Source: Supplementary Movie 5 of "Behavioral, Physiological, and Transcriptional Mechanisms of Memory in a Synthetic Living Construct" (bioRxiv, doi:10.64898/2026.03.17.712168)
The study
The authors make basal Xenobots, self-rounding motile bodies grown from Xenopus laevis embryonic ectodermal explants ("animal caps") with no sculpting, scaffold or genetic editing. Their surface carries multiciliated cells and they have no nerves or muscles. The authors study how they move and how they respond to chemical stimuli.

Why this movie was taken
It is part of the baseline description of motion, with no chemical stimulus. One mature (day 7) Xenobot of the motion class called "spinner" is filmed in 0.75X MMR containing fine carmine particles as flow tracers, in a 1.75 mm deep glass depression slide under a dissecting microscope. Left panel, "Brightfield": the Xenobot and the particles. Right panel, "Flowtrace": the recording processed so that particle movement over a short run of frames appears as bright streaks; moving edges of the Xenobot also leave trails. There is no fluorescent marker. Acquisition was 33 frames per second; playback speed is not stated, and no clock or scale bar is visible.

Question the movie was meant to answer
How does the surrounding fluid move around a spinner Xenobot, and how does this relate to the body's own motion?

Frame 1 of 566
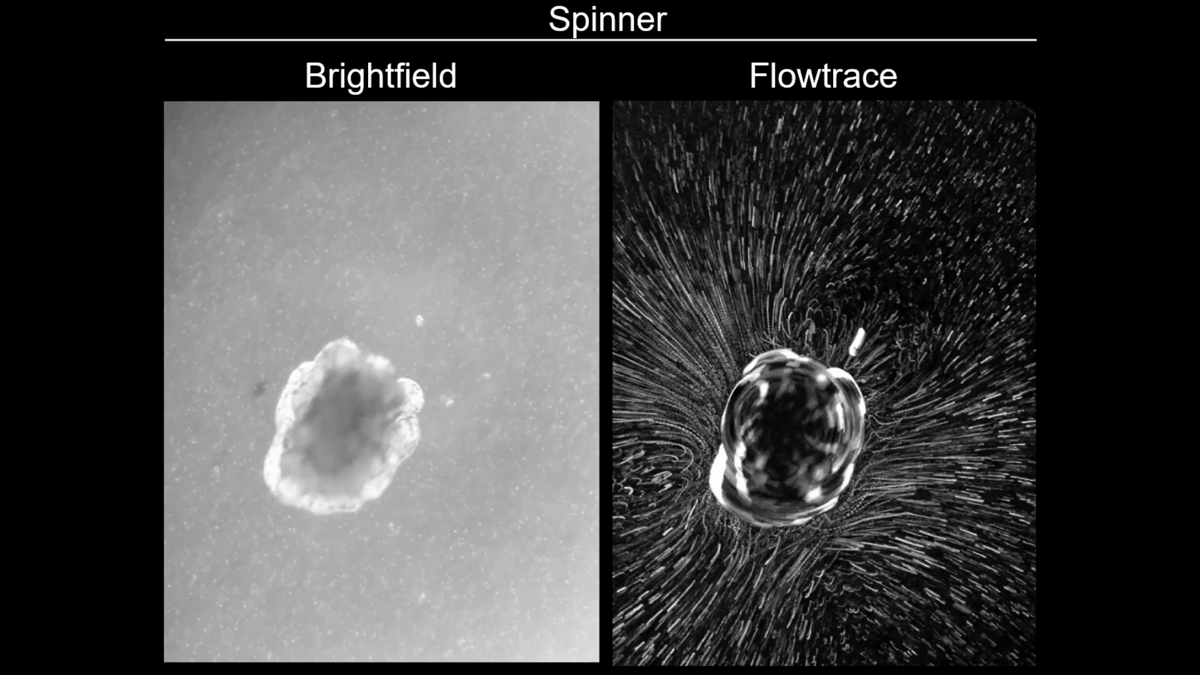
This Xenobot is a rounded body of Xenopus ectoderm: a surface epithelium containing multiciliated cells around a denser interior, without nerves or muscle. In Xenopus epidermis, each multiciliated cell carries many motile cilia, whose dynein-driven, asymmetric strokes push fluid along the surface. At this scale viscosity dominates, so fluid is driven and the body is propelled only while cilia beat, and the reaction to their strokes moves the body. An uneven arrangement of ciliary forces can leave a net torque with little net thrust, which is probably what makes a spinner. The tracers test how the flow relates to that rotation.

The tissue is already turning: its surface features smear into concentric arcs about a point near the body's middle, while the outline, irregular and lobed in brightfield, becomes nearly round in the trace. Its cilia, too small to resolve here, are evidently driving fluid well beyond the surface, because carmine tracks extend several body widths out. Yet the fluid does not simply circle with the body; many tracks run roughly radially, fanning toward or away from it, with curled eddies between some of these streams. This suggests regional inflow and outflow from patchy ciliary pumping, rather than drag by a rotating solid alone. One frame cannot give the direction of spin or flow.

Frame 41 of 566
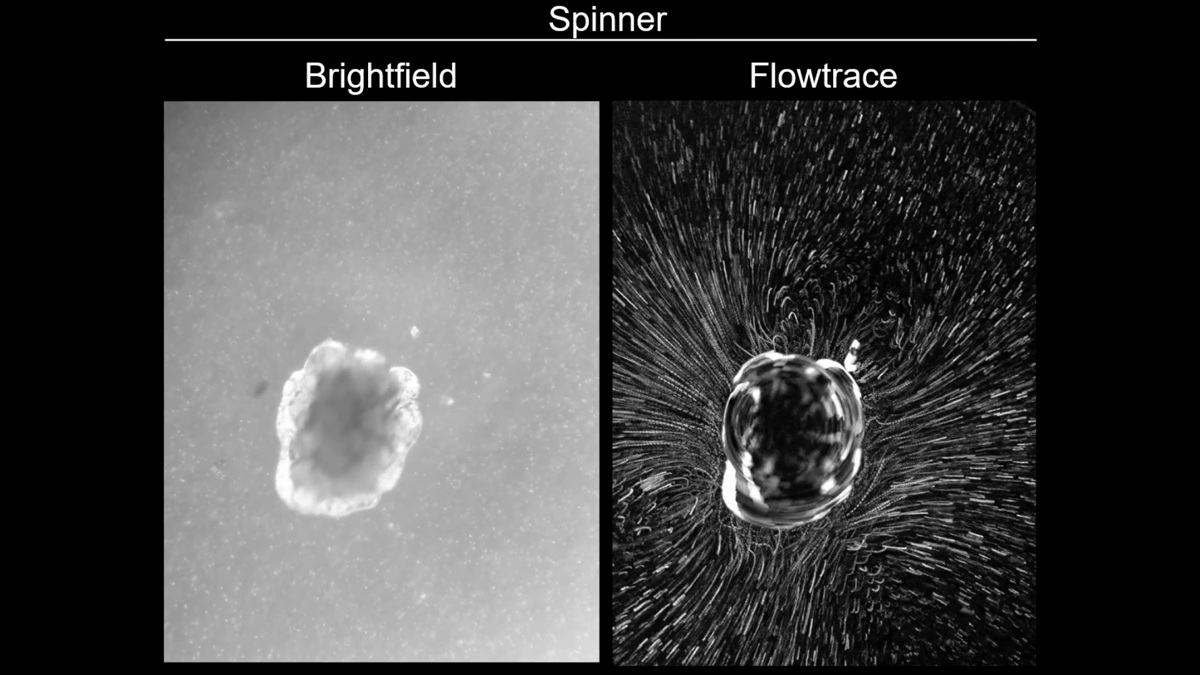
The Xenobot turns steadily in place, anticlockwise as viewed. Its surface lobes advance together by roughly 12 degrees while its centre barely shifts, so the tissue rotates almost as a rigid body, with no sign of contraction or reshaping. Its cilia therefore seem to supply a sustained torque with little net in-plane thrust, as proposed earlier.

The flow pattern turns too: the curled eddies beside the body move around it in the same sense, by a similar small angle. This supports patchy pumping anchored in the epithelium, probably from differences in multiciliated cell density or beat orientation, with each patch carrying its currents around as the body turns. Chamber-wide drift would not be expected to follow the tissue this way, though a larger rotation would test it better.

The fine particles in brightfield give the directions of the streams. Cilia push fluid outward along both long flanks, about twice as fast on the left as on the right, and fluid returns toward both ends. A conspicuous clump of particles is drawn almost straight inward toward a lobe, in the narrower inflow near the upper end.

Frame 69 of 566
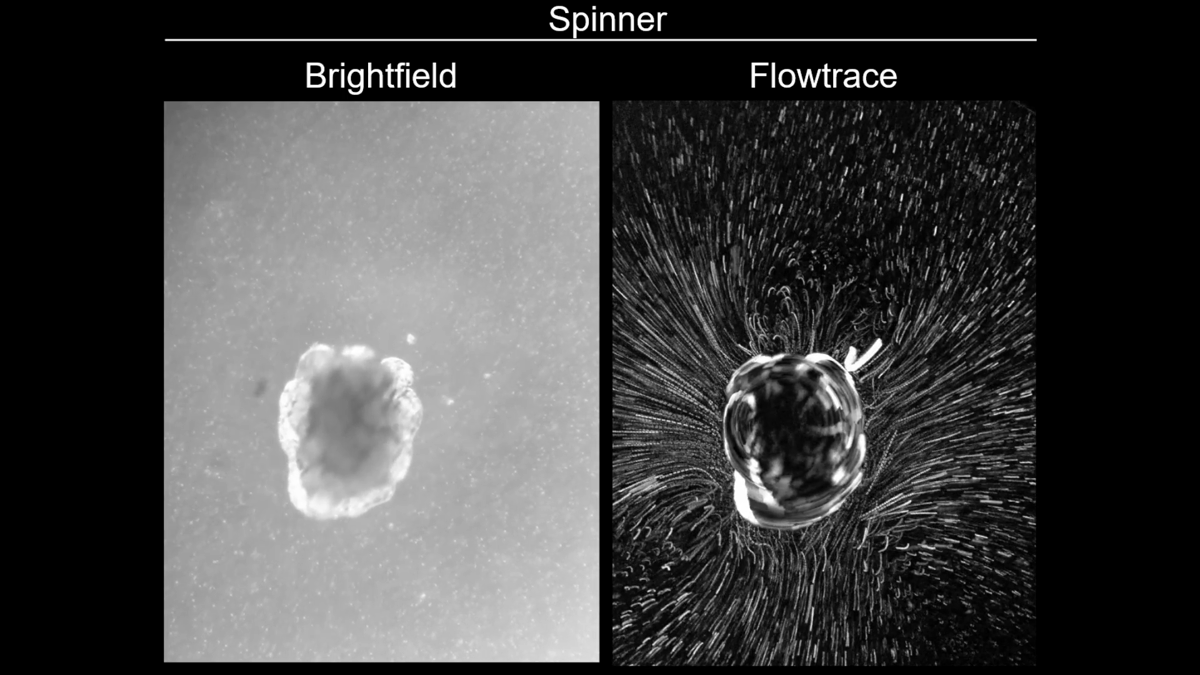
The Xenobot keeps spinning anticlockwise at about the same pace: its lobes and blunt corner advance by another 11 degrees, with little drift and no reshaping. The cilia thus still provide a steady torque.

The clump near one lobe now adds a second flow direction. In brightfield it is still being drawn toward the tissue by the narrow inflow. The trace pools a few dozen frames still to come, so it already shows positions the clump has not reached, and there the inward path shortens while a second arm lengthens away from the body. The clump is probably pulled in, turned near the surface and expelled.

The eddies below the body also shift anticlockwise, supporting pumping patches fixed in the epithelium. The clump has kept the same bearing while the tissue turned beneath it, so rotation is probably bringing the edge of the neighbouring outward-pumping flank to it, although a local recirculating eddy could turn it too.

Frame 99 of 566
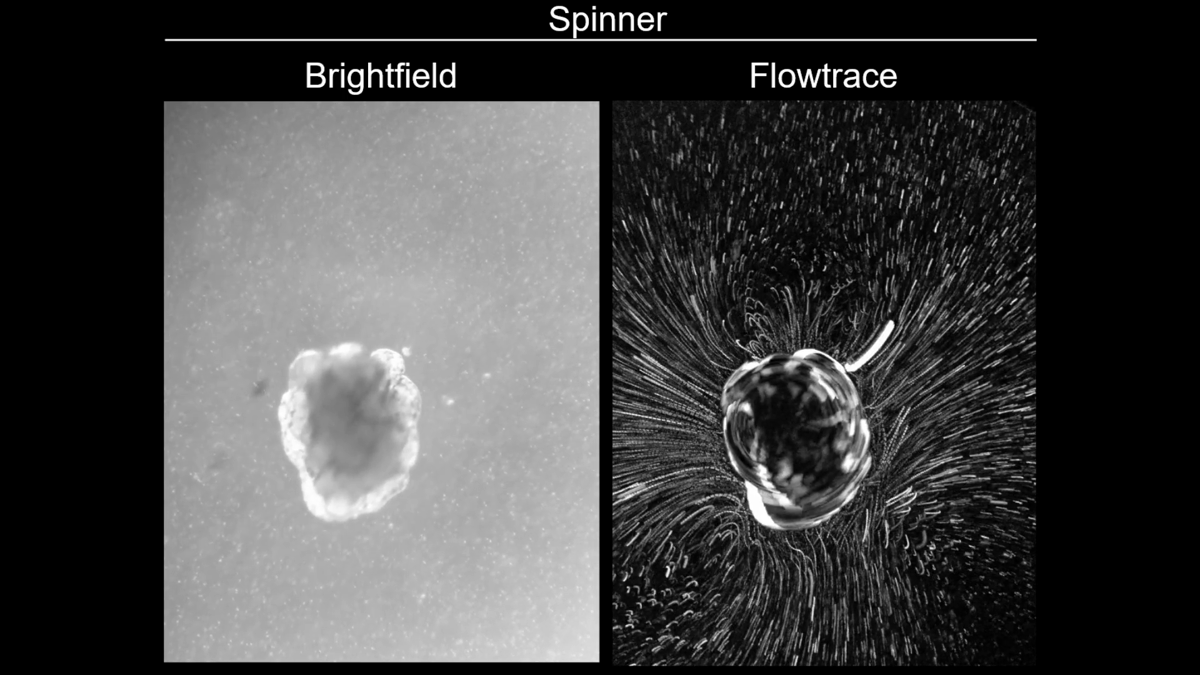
The cilia keep up a steady torque: the lobes advance another 11 or 12 degrees anticlockwise about a nearly fixed centre, without reshaping, and the eddies on both ends of the body shift the same way. Total rotation is now about 34 degrees, which strengthens the case that the pumping pattern is anchored in the epithelium rather than in the chamber.

In brightfield, the clump has crept in to the edge of a lobe. In the trace, which runs ahead, its inward arm has disappeared while the outward arm has lengthened into a curved path along the neighbouring fan of streams. This favours capture and re-expulsion over a tight, closed eddy, although brightfield has yet to show the departure.

The body draws fluid in through the narrower stream flanked by eddies and expels it along the broad flank beside it. Fine particles show the opposite flank expelling fluid too, about twice as fast, while the lower end draws it in.

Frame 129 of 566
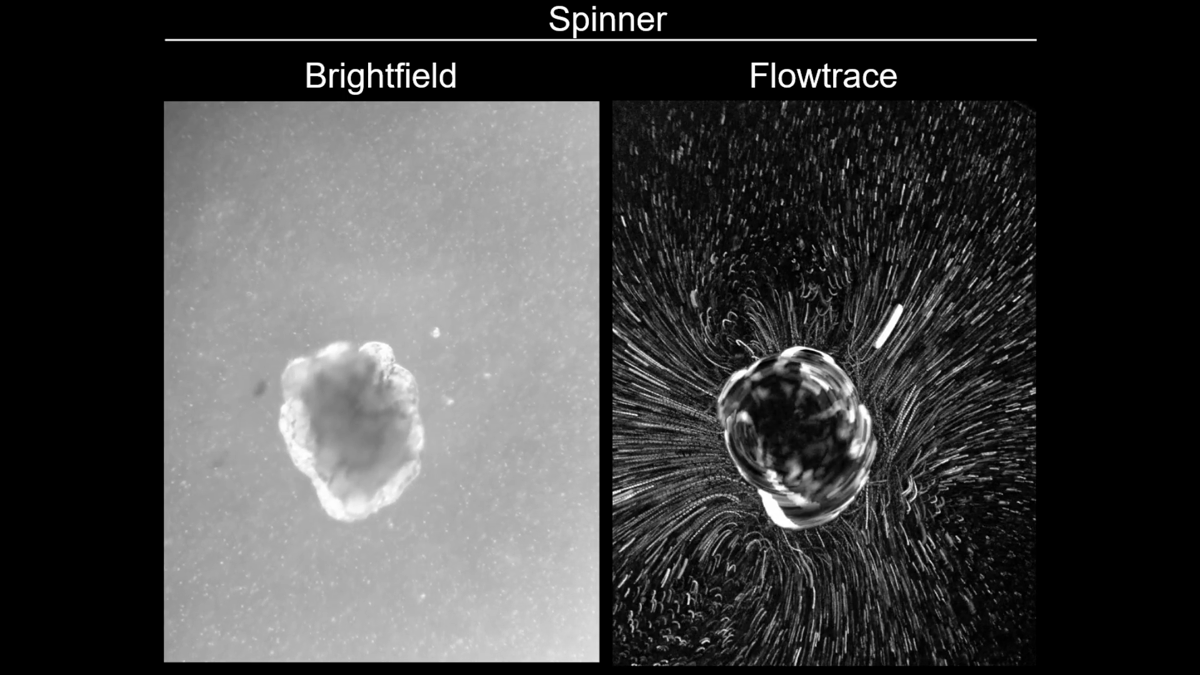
The clump's departure is now visible in brightfield: ciliary flow carries it off the lobe and out along the neighbouring fan. This confirms the inferred capture and re-expulsion, and makes a tight closed eddy unlikely. The clump leaves quickly, then slows, and its trace shortens accordingly, as expected when cilia drive fluid at the surface and viscosity spreads that momentum into a growing volume.

The clump also slips about 6 degrees clockwise around the body while the body turns nearly 12 degrees anticlockwise. The solid is therefore not simply dragging this particle along; cilia here may push fluid backward against the spin, which would contribute to the torque. The evidence is weak, because fine particles a little farther out show no clockwise flow.

The eddies flanking both ends shift anticlockwise with the epithelium again, and the fine particles show inflow at the two ends and outflow along the two flanks. Such opposed pumping would cancel much of the net thrust, helping explain why the body nearly stays in place, though the far flank pumps about twice as fast, so cancellation need not be complete.

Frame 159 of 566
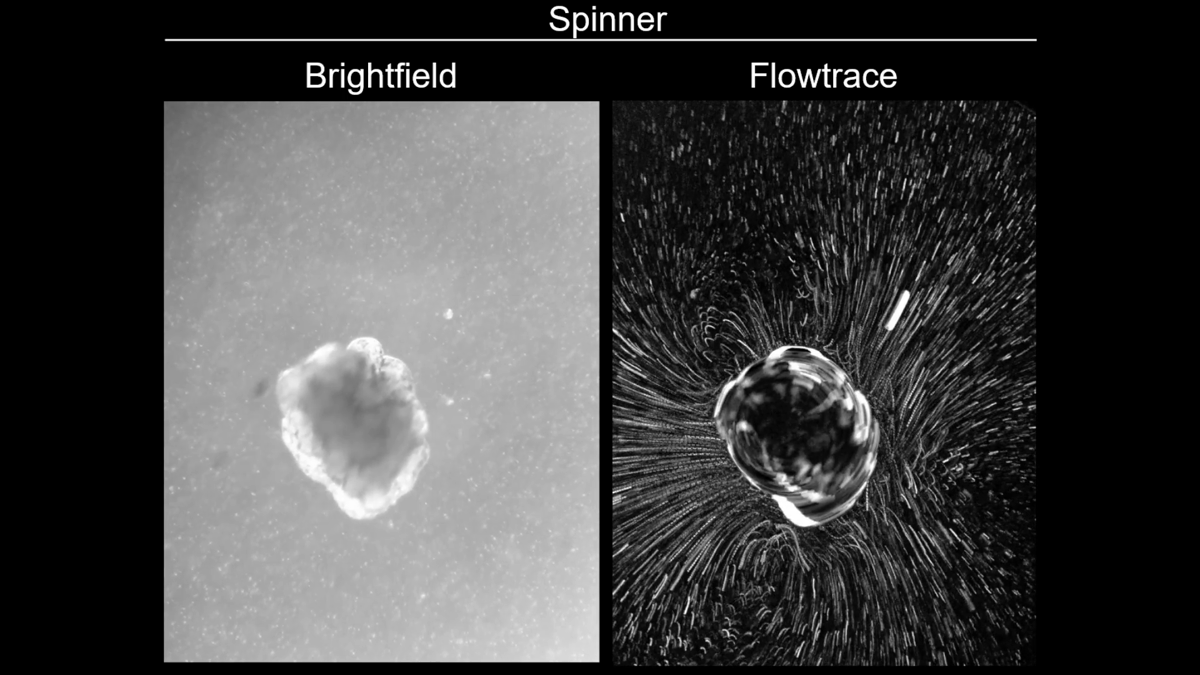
The cilia keep the torque steady: the lobes and the blunt lower corner advance nearly another 12 degrees anticlockwise, bringing the total to about 58, without reshaping. The body has crept less than a tenth of its width so far. The curled eddies again move around with the epithelium, as expected if pumping patches are fixed in the tissue.

The expelled clump keeps moving away more slowly, along a nearly radial line. The clockwise slip seen close to the lobe has not continued at this distance, so any backward push against the spin is probably confined to fluid near the surface, and the evidence for it remains weak. Farther out, outward pumping dominates this clump's motion over swirl from the turning body.

The two ends both draw fluid in, as fine particles show, but they are not matched. The inflow near the upper end is a narrow stream enclosed by eddies, whereas the lower end draws from a sector about twice as wide, so ciliary pumping is unequal around the body.

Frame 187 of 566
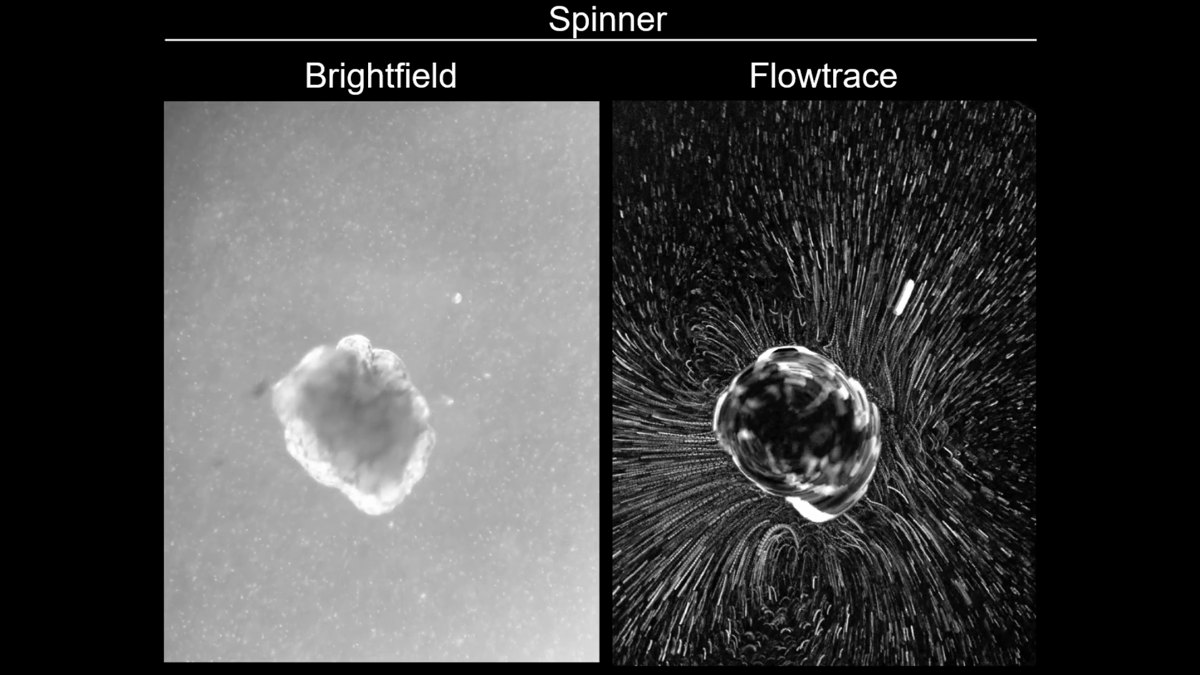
The cilia hold the same steady torque: the lobes and blunt lower corner advance almost another 11 degrees anticlockwise, to nearly 70 in all, without obvious reshaping. The eddies follow on every visible side, and the outward fan spreads farther across the upper end, so the whole pumping pattern keeps turning with the epithelium.

The expelled clump, by contrast, continues almost straight outward and slows slightly, keeping nearly the same bearing from the body. The pattern is therefore rotating past the fluid rather than sweeping it around. Viscosity probably lets the currents readjust quickly as each group of multiciliated cells reaches a new bearing, so local fluid experiences changing inflow and outflow.

The curled arch below the lower corner is now larger and clearer, marking where streams bend between neighbouring sectors. The eddies on the right flank, which border the broad inflow, are also advancing toward the clump's bearing. The clump should stall or reverse as they arrive, but it is still moving out.

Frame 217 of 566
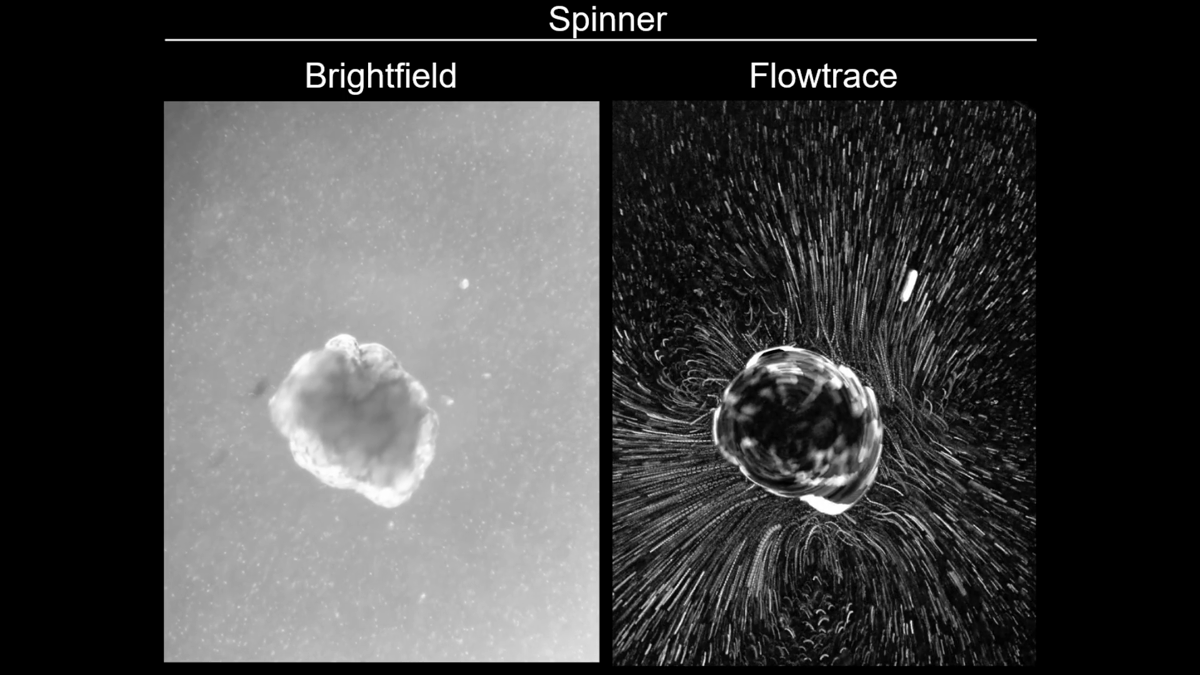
The cilia keep the body spinning anticlockwise at an unchanged pace: the lobes and blunt lower corner advance another 11 or 12 degrees, about 80 in all, without reshaping. The eddies at the upper left, below the corner and on the right flank all shift with the epithelium, so the pumping pattern remains locked to the tissue.

Beneath the body, one beaded track traces the far side's flow. It loses its curved inner end and remains as a straighter arm pointing away from the tissue, as the clump's track did when it was expelled. A particle there was probably turned near the lower arch and pushed out along the lower-left flank. Fine particles in brightfield agree: both long flanks expel fluid, the lower-left one about twice as fast.

The clump still drifts outward on nearly the same bearing, slightly more slowly. The right-flank eddies remain well short of that bearing, so whether the clump will stall or reverse is not yet tested.

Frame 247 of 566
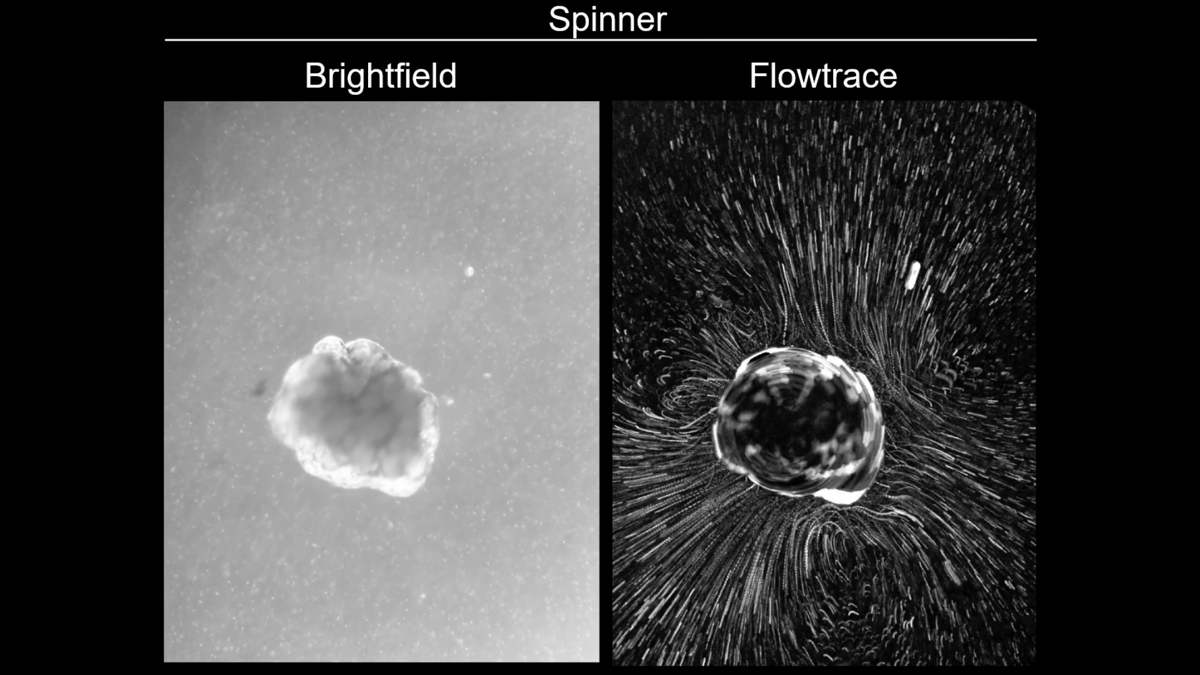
The cilia maintain the spin, turning the lobes and blunt lower corner another 11 degrees or so anticlockwise, to about a quarter turn in all, without reshaping. The eddies beside the upper left, the right flank and the lower corner again move with the epithelium.

The lower-left flank keeps pumping outward. The inner end of its beaded track retreats steadily from the tissue while the track remains nearly straight, as expected if ciliary flow is carrying that particle away. Both flanks expel fluid while the ends draw it in, but outflow takes up more of the circumference and is faster, so some replacement fluid must enter from above or below the imaged plane.

The outflow can dominate even though the body spins: in a freely suspended, self-driven body, ciliary torque and viscous drag on the rotating tissue nearly balance, leaving little long-range swirl. The average swirl around this body is indeed weak, roughly a tenth of the speed of the tissue edge. Contact with the dish could alter this. The expelled clump fits that picture, still creeping outward on almost the same bearing, with the right-flank eddies not yet there.

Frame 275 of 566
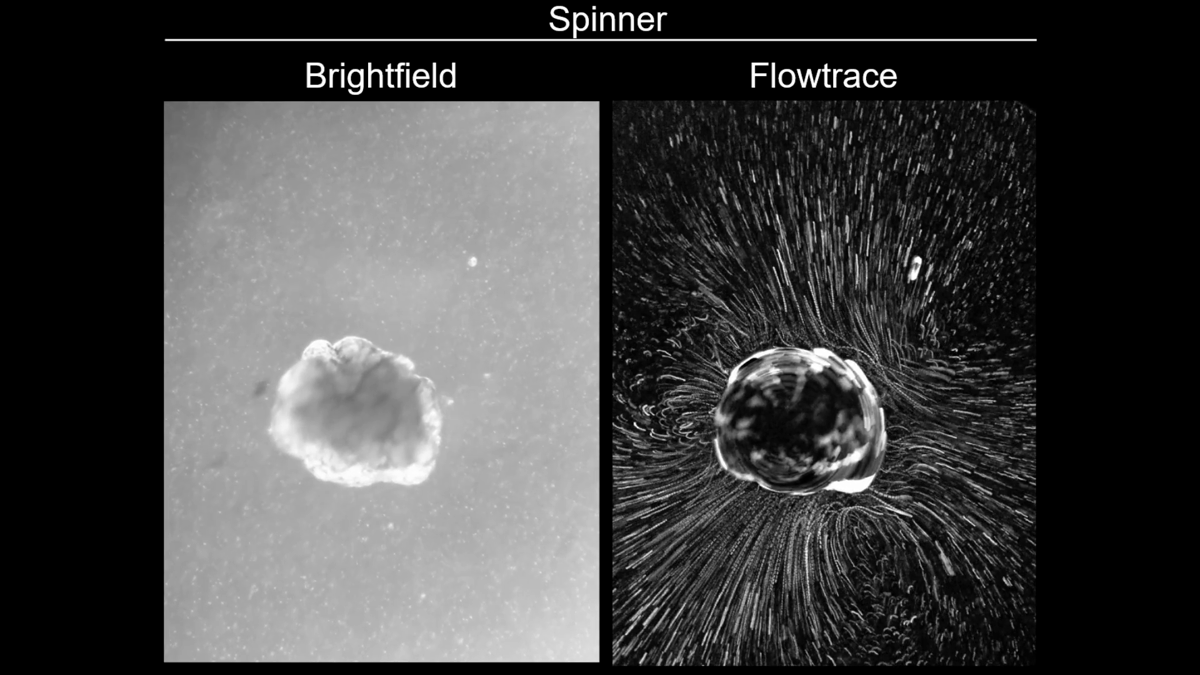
The cilia have now turned the body through a little more than a quarter turn, about 102 degrees, with nearly 11 degrees here at the same pace and no reshaping. The eddies have gone round with it: those bordering the narrow stream, first near the upper end, now lie beside the left side, while the outflow flanks face above and below. A pattern set by the chamber should not follow the tissue this far, so pumping domains fixed in the epithelium are now the best explanation.

The upper flank also gains evidence beyond the clump. A beaded track that reached close to the tissue loses its inner end and lies farther out, as expected for a particle expelled by ciliary flow.

The clump itself still moves outward on nearly the same bearing, but its trace is shorter. The right-flank eddies have come closer without reaching it, so this slowing could reflect either weaker flow with distance or the approaching edge of the outflow sector.

